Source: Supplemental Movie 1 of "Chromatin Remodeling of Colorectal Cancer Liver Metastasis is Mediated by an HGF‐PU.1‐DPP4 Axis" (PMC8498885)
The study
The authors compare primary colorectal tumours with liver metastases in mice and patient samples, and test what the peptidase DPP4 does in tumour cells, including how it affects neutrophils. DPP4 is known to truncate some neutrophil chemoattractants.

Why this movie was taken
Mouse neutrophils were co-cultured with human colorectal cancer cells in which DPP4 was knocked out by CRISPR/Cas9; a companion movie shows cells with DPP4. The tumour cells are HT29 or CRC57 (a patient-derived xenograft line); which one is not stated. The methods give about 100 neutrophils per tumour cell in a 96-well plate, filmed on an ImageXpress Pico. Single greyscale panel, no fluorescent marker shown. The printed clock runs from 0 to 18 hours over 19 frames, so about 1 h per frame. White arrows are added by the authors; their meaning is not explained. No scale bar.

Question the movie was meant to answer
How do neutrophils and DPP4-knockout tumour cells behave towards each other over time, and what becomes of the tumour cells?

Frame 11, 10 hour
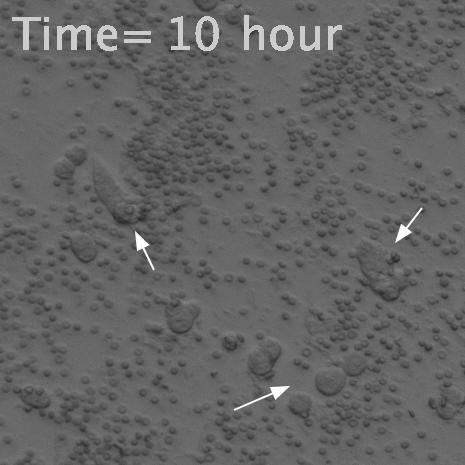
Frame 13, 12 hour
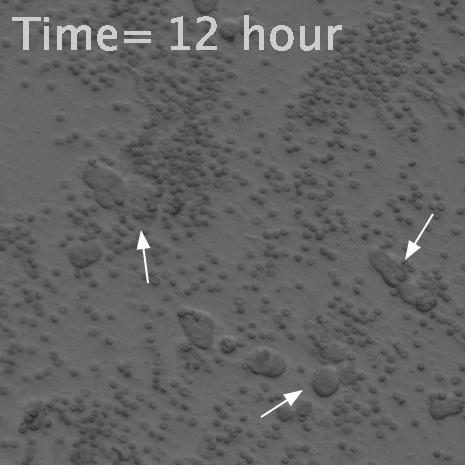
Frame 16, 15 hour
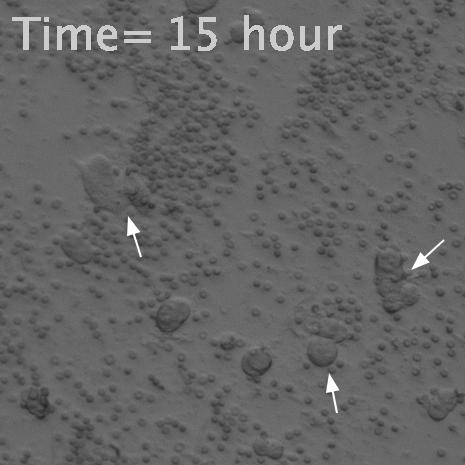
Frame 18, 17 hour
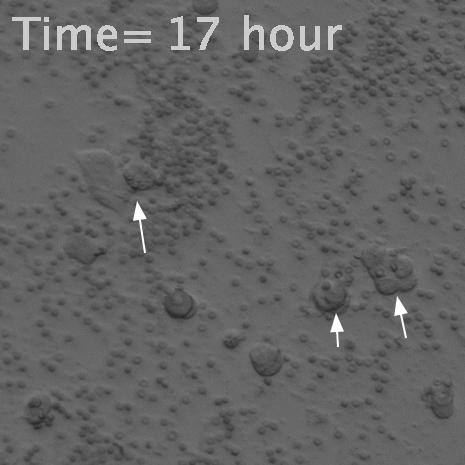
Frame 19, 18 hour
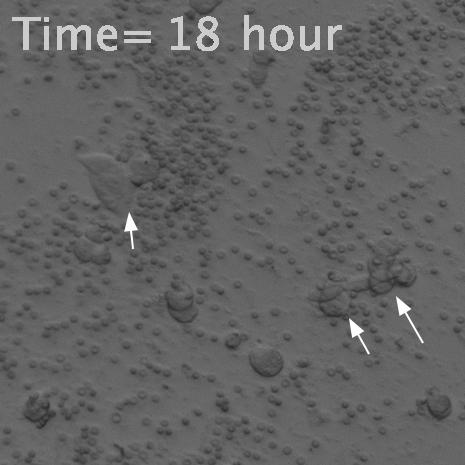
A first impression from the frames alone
A thin tumour-cell sheet carrying many neutrophils contracts into a body with neutrophil-sized circles on or in it: possible uptake of neutrophils by tumour cells. Seen: at 15 h a thin, roughly circular sheet carries a field of separate neutrophil-sized cells. At 16 h the sheet is smaller. At 17 h it and the round cell form one compact body with several neutrophil-sized circles within its outline, and the right-hand group also shows small ringed bodies inside its outline. Fewer loose neutrophils lie around it than at 15 h. Inference: the contracting sheet may have gathered or internalised neutrophils, so the engulfment could run from tumour cell to neutrophil. Carcinoma cells containing neutrophils have been described elsewhere (emperipolesis or cannibalism). Neutrophils simply lying on top would look the same in this contrast.

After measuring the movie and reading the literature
Neutrophils overlap tumour cells; engulfment not shown
In one frame of this film, three sharp neutrophil-sized rings appear on or within two clumps of cancer cells, but unlabelled hourly images cannot say whether they are inside, and the "contracting sheet" was really a long-standing thin patch joined by two other cells.

The test this claim most needs, optical sections or a label that separates inside from outside, cannot be run on an unlabelled hourly film. What follows rests on one event: two neighbouring cell groups in four frames.

Part of the observation is there. At 15 h a thin round patch carries separate neutrophils; at 17 h a compact body stands nearby with neutrophil-sized rings on or near it, and two rings lie within the right-hand group's outline.

The sequence was misread. The patch is not a sheet that had just spread: its outline is faintly visible from 8-9 h, and a dark mark at its site is the best or second-best match in the field at 1-3 h and 8-13 h. The mark is not identified at 4-7 h, so identity across that gap is inferred. Whether the patch is a spread cell, a dead cell's remains or something else cannot be told. At 15-16 h a separate thick oval cell lies on it beside the smooth round cell. The 17 h body looks like those two overlapping, and two lobes are seen again at 18 h.

Are neutrophils inside? Of five rings round the lower body, four are outside its outline and one is on its rim. Neutrophil-like hits within both outlines number 10, 8, 9 and 7 at 15-18 h, at chance in four of four frames when the outlines are moved over the field. Against my reading, sharp rings are over-represented: three at 17 h where moved outlines usually give none (P 0.003), and three at 18 h (P 0.028). Cells raised on top of tumour cells, vacuoles, or real uptake could each give this; simple random overlap does not. Loose neutrophils also fall within 45 px (22 to 12, beyond random discs), but not within 70 px (39 to 39).

In the DPP4-positive movie one rounded tumour cell has a ring within its outline in 3 of 12 frames, at changing positions. So such images are not special to the knockout.

The paper reports contact and killing, and its legend says the arrows mark killing; uptake is not mentioned in the passages read or in Figure S7. Neutrophil uptake is established for glioblastoma and oral carcinoma cells with labels, so a true event here would be a new case of a known kind.

I conclude that neutrophils on or against the tumour cells are most likely (about 70%), vacuoles or blebs next (15%), uptake of one or two neutrophils possible (12%). The contracting-sheet mechanism is not supported; uptake itself is untested. No cause, cell death or DPP4 effect was measured.

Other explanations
(a) Real uptake of one or two neutrophils: about 12%. For: 2 sharp rings well inside the right-hand outline at 17 h; sharp-ring excess; local loss within 45 px; uptake is known in other tumour cells. Against: no total excess, no ring tracked inside, no loss within 70 px. (b) Vacuoles or blebs in stressed or dying tumour cells: about 15%. For: high contrast and excess within outlines; the authors mark these groups as killing sites. Against: they have neutrophil size and template match 0.72-0.86. (c) Tumour cell over or in tumour cell: explains the larger nested circle (about 20 px against about 9 px), not the small rings; compatible with the main reading. The two lobes at 18 h favour overlap over enclosure. (d) Neutrophil attack from outside, the authors' reading: compatible with overlap; death was not measured here.

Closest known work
Nearest opened: PMC11217441 (opened in part): time-lapse and electron microscopy show glioblastoma cells taking up labelled neutrophil-like cells. Same direction as proposed; differs in tumour and in having proof. PMC7593655 (opened in part): oral carcinoma H157 cells cocultured 8 h with labelled neutrophils form neutrophil-in-tumour structures. PMC11816126 (opened in part): review listing neutrophils in many carcinomas, including intestinal and gastric. PMC8325834 (opened in part): leukocyte engulfment by cancer lines; it cites a 2019 paper on heterotypic cell-in-cell structures in colon cancer, which I did not read. PMC3610684 (no match for neutrophil, colon or HT29; abstract): immune cells entering carcinoma lines. PMC6260552 (abstract only): neutrophils in squamous carcinoma. What would be left as new is only the colorectal, DPP4-knockout setting, and that is unproven here.

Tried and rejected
Stage drift: a jump of about 23 px between 0 and 1 h, then 0-6 px shifts, too small to make the event, though correlations were low, 0.16-0.28. Neutrophil loss as a sign of uptake: present at 45 px, absent at 70 px. Ring contrast as a test for inside versus outside: rings on bodies 55-62 grey levels against a free 90th percentile of 45; not decisive and leaves an excess that chance overlap does not explain. Total hits inside outlines: no excess, but the detector fires on tumour texture and was not tested on a known internal neutrophil, so one or two cannot be excluded.

